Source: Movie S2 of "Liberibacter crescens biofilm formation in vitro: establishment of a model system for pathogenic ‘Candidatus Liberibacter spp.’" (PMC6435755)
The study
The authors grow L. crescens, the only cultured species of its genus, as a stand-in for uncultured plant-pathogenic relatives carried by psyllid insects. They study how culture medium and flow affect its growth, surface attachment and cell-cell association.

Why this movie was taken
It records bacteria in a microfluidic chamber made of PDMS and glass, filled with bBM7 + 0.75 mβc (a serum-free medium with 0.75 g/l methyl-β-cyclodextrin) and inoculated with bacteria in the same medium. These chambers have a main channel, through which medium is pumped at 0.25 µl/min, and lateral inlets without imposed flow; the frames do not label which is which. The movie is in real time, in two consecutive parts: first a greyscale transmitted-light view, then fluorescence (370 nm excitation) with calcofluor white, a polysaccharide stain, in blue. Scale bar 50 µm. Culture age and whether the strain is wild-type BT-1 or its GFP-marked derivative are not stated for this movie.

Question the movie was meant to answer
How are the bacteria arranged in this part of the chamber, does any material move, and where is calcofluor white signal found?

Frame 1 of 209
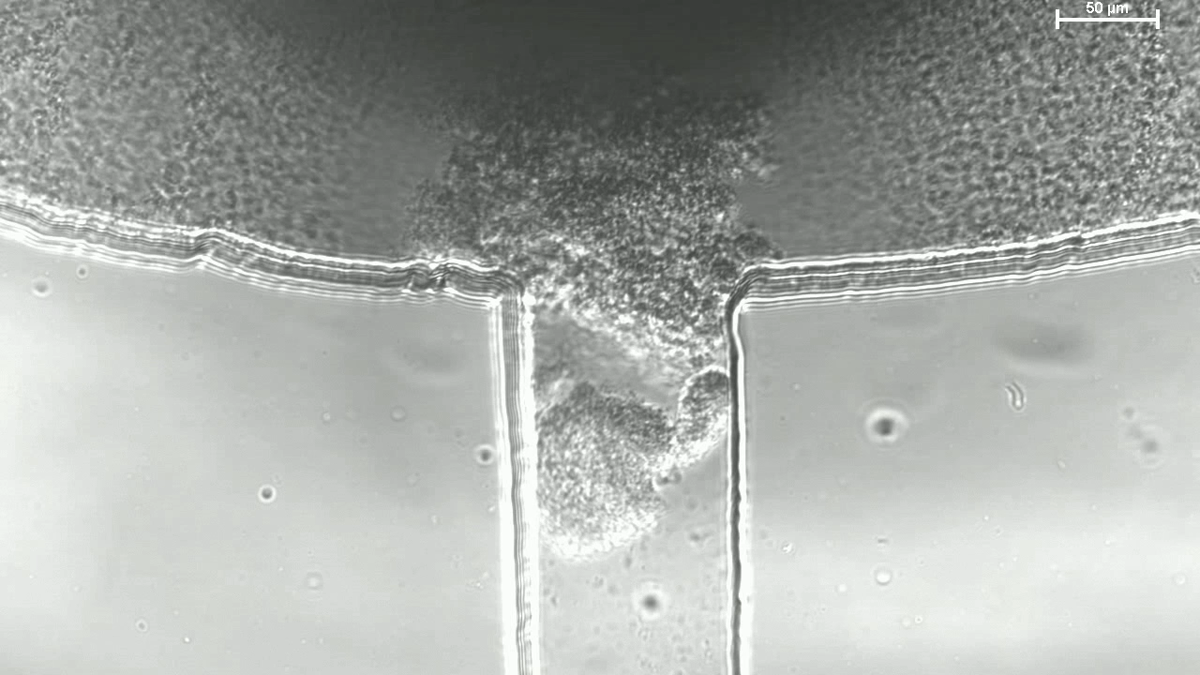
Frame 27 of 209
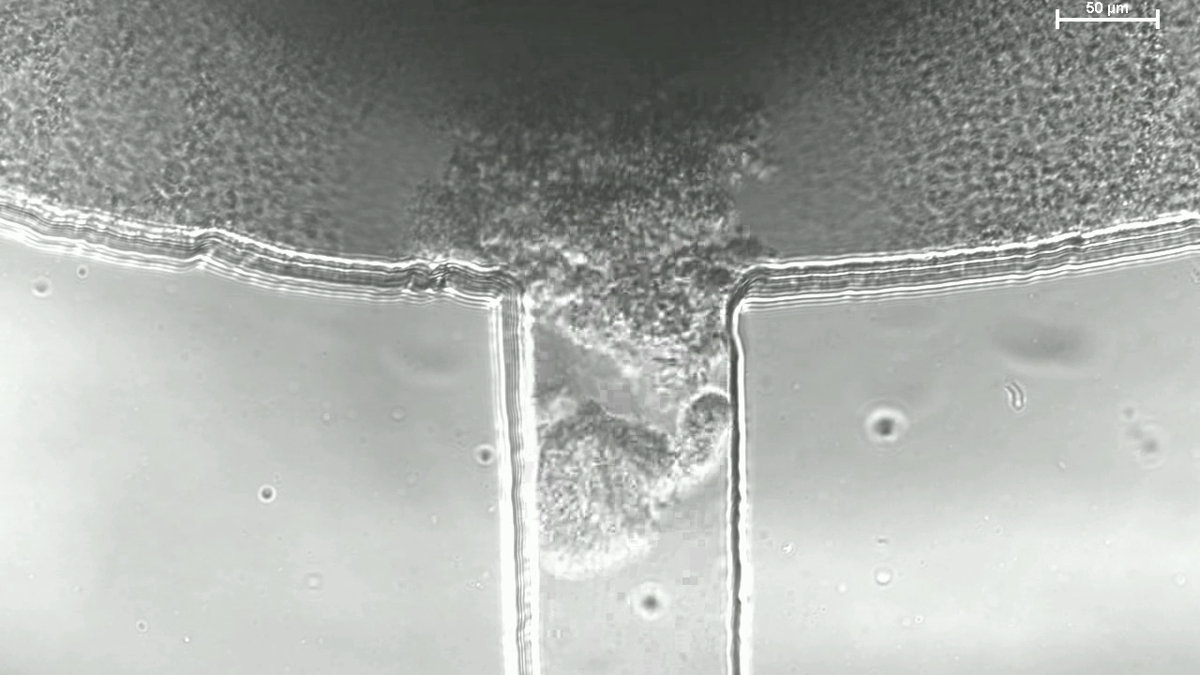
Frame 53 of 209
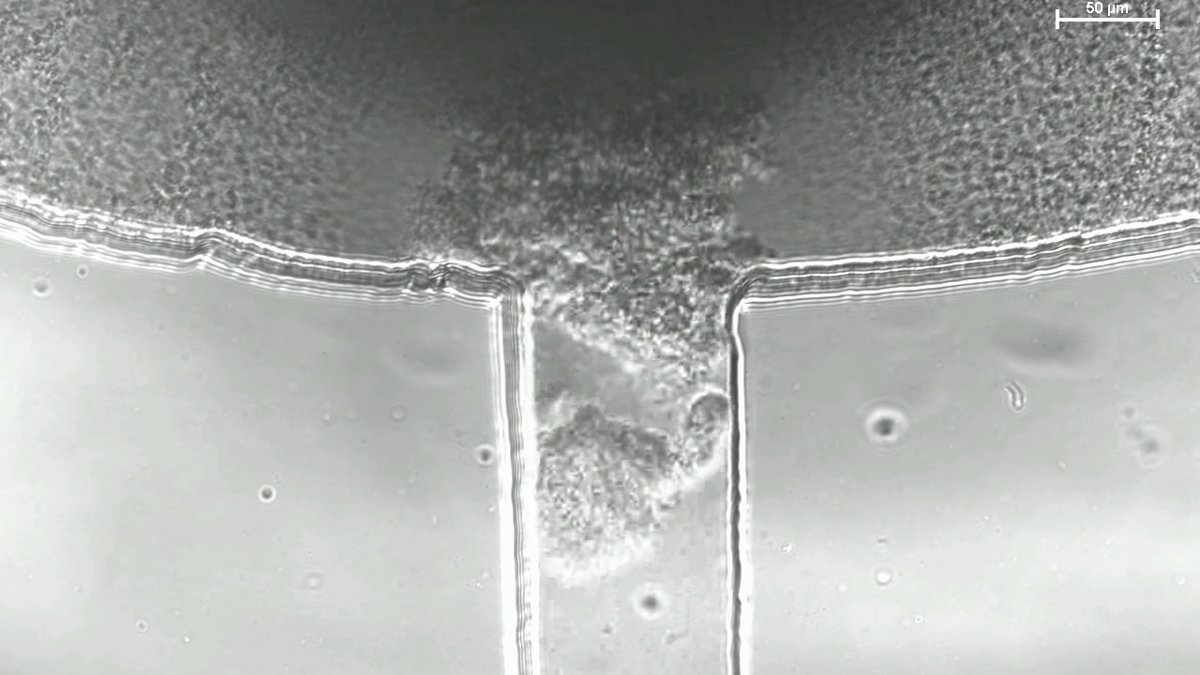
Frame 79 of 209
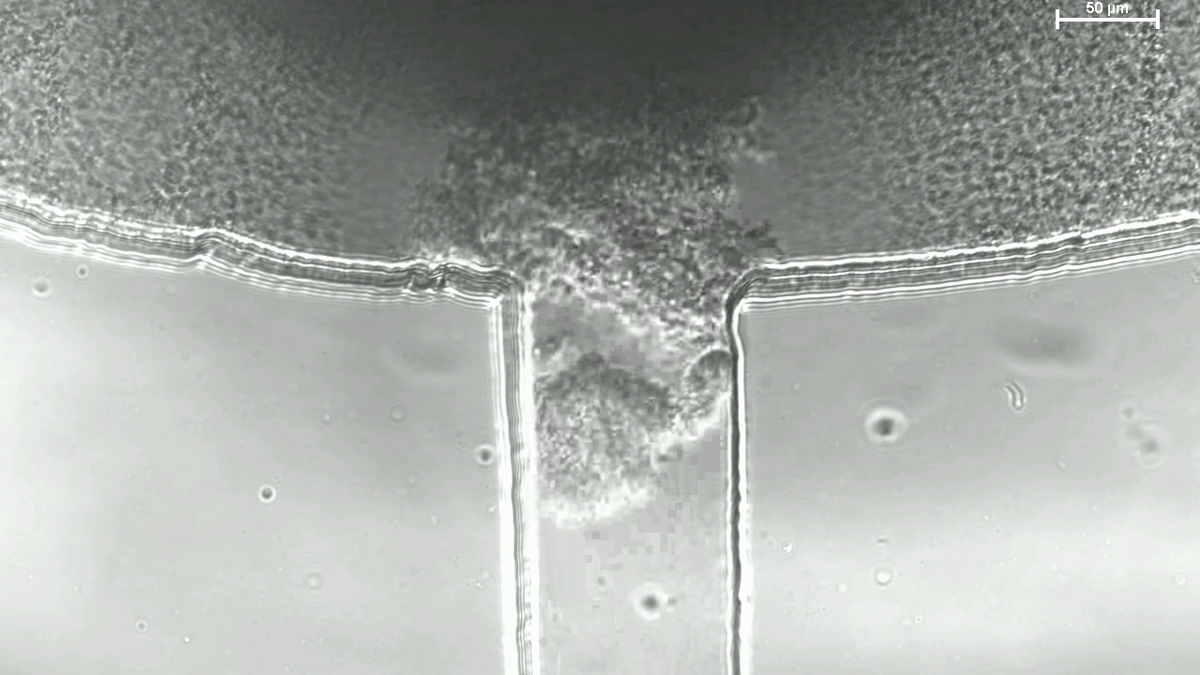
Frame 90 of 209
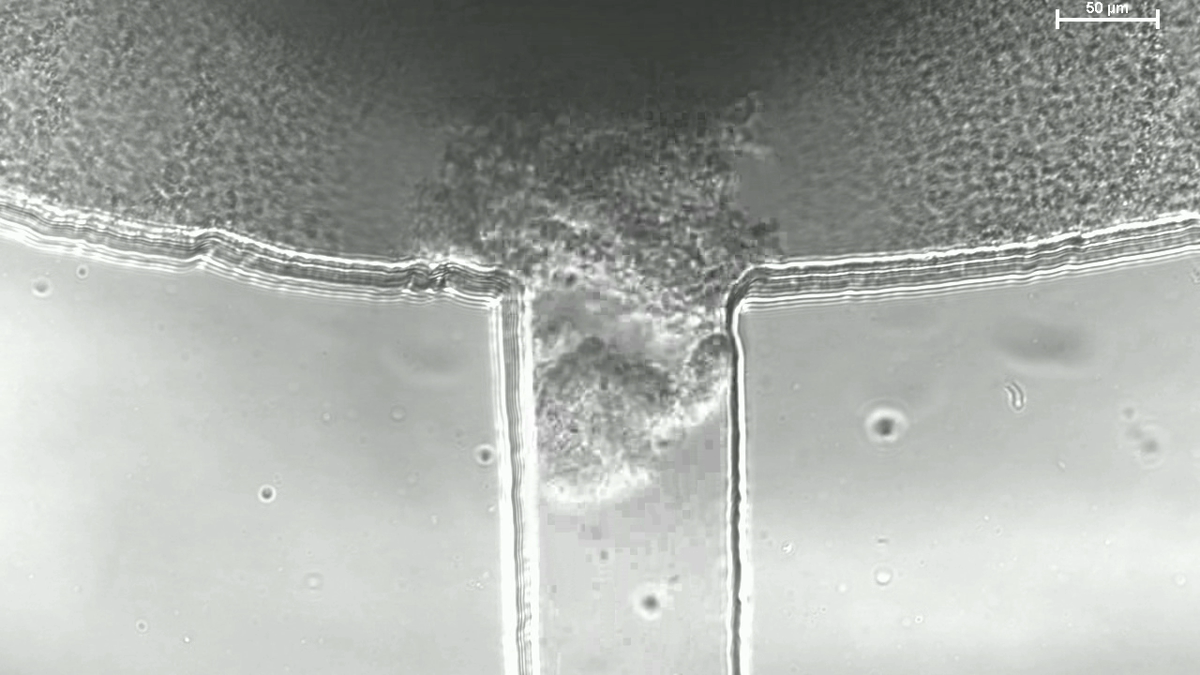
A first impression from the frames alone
The lobe changes sides relative to the larger aggregate between the two recordings, so either the plug was remodelled or it is a different body. In transmitted light the lobe lies on the mouth side of the larger aggregate's centre, against the opposite wall. In fluorescence it lies beside the aggregate or deeper than it. When the larger body is about equally deep (compare frame 1 with frame 183), the stained lobe sits roughly 50-70 µm deeper than the transmitted-light lobe, by rough estimate from the contact sheets. Ordinary rocking within either part does not obviously bring the two arrangements together. The notes treat the two as one lobe. The bridge may have swung far during the unrecorded gap, or the transmitted-light lobe may correspond to the stained band's wall end and the stained lobe may be newly arranged. If it is one lobe, the bridge survived a much larger rotation than either recording shows.

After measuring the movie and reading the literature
Bacterial lobe changes position between two recordings
In a clump of bacteria stuck in a side channel, a small attached lobe points towards the channel mouth throughout the first recording and sideways or deeper throughout the second, probably because it swung on a soft attachment during a gap that was not filmed.

What cannot be tested comes first: the interval between the recordings was not filmed, so whether the two lobes are one body, and what moved it, is inferred. One identity check went against it: by the same rule, the first lobe is 1.4-1.7 times larger in area than the second, though hand outlines of phase images and thresholds of stain are not fully comparable.

The movie shows a clump of Liberibacter crescens at the mouth of a side channel, with a large aggregate deeper in and a small rounded lobe at its right shoulder. In transmitted light the lobe is on the mouth side of the aggregate centre in 92 of 92 frames, by 19-31° (one hand-outlined frame, the rest tracked). In fluorescence it is on the deep side in 113 of 113 measured frames, by 7-53°. The closest poses remain 25-33° and 23-29 µm apart, beyond outline error of about 6-7°. At the reader's frames the shift is about 48-53 µm. Overlays show the stained lobe over what was clear medium. View shift, blur and workable thresholds do not explain it. The observation is confirmed.

The interpretation is partly supported. Broad remodelling is unlikely because the plug footprint, corner piece and band layout persist, although the plug moved in the first part and not the second. The claim that the bridge survived a much larger rotation than either recording shows is not needed: fluorescence alone shows a 46° swing with the lobe joined, larger than the smallest gap. I favour one lobe on a soft neck, turned inward during the gap (about 65%). That it is a different body, such as the wall end of the stained band, remains open (about 22%): the first lobe follows the aggregate only modestly better than the band does (0.89 against 0.73-0.78).

In fluorescence, the lobe lies 7-12° deeper later than earlier at some matched depths, but the difference vanishes or reverses at others. I therefore do not claim lasting deformation.

The paper says medium in these inlets moved through chamber handling, citing this movie, and that stain flowed for six hours before imaging; which part came first relative to staining is not stated. Its text, Figs 5-8 and supplement do not describe the lobe's shift. Soft flocs deforming in slow flow are already known. What is left is one real change of pose, of low biological interest, across an unfilmed gap.

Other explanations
1. Different body: the TL lobe is the wall end of the stained band (or merged with it) and the FL lobe is newly placed or newly visible (about 22%). For: the TL cap adjoins the band's wall end in overlays; the TL lobe is larger. Against: in TL it is visibly joined to the aggregate and follows it at slope 0.89 against 0.73-0.78 for the band, only a modest difference; the FL lobe's place is empty medium in TL. Not excluded.

2. Broad plug remodelling (about 8%). For: the plug moved in TL (slope 0.48) but not in FL (slope 0), and its right half is only weakly stained. Against: footprint, corner piece and band layout persist. FL is saturated, so the stillness is weak evidence.

3. Focus, projection or stain contrast (about 5%). For: FL sums depth and is saturated, TL edges have halo. Against: the FL lobe lies over clear medium in TL; blur and threshold (where segmentation works) hardly change the FL angle.

4. Reversible rocking alone, of the size filmed in TL: rejected, 0 of 92 TL frames reach the deep side and 0 of 113 FL frames reach the mouth side.

5. Growth or active cell movement: no evidence; aggregate, band and small spot move together (r about 0.99), as pushed liquid would do. Not directly tested.

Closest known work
Nearest opened: PMC4538384. Same: soft matrix-bound bacterial flocs in microchannels show recoverable large strain and then viscous response in slow flow. Differs: streamers stretched at pillars under imposed flow. Left as new: only a description of one L. crescens lobe changing angle; no force or material property.
PMC6435755 (source, opened): same movie, reports floating aggregates and handling-driven movement, no lobe tracking.
PMC4997318 (opened): creep and necking failure of streamers; here no break is seen and creep is not established.
PMC6590827 (opened): L. crescens in similar chambers; passages read concern growth inhibition.
PMC9544383 and PMC12846841: search summaries only, on biofilm deformation models and viscoelastic Ralstonia biofilms.

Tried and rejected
- Drift or view shift: field stable, landmarks align.
- Rocking alone: ranges do not overlap.
- Threshold or blur: stable at 205-225; 190 merges bodies and fails in three of five frames; the -71° at frame 93 was such a failure.
- Hand-outline error: jitter of about ±6-7° is too small to close the gap.
- Lobe shape as proof of identity: IoU 0.60, flat from -6° to 36°. Lobe area: against identity.
- Aggregate-only turn: 12° or 36° by outline, so hinge and whole-body turn cannot be separated.
- My first claim of a minimum 31-36° gap used frame 1 only; with all tracked frames it is 25-33°.
- My first claim of accumulating, partly lasting swing: withdrawn, since the sign reverses at 472 px.
- True speeds: not given, frame interval unknown and about every sixth frame nearly repeats.
- Literature on hinged or rolling biofilm pieces: no direct match in seven searches.

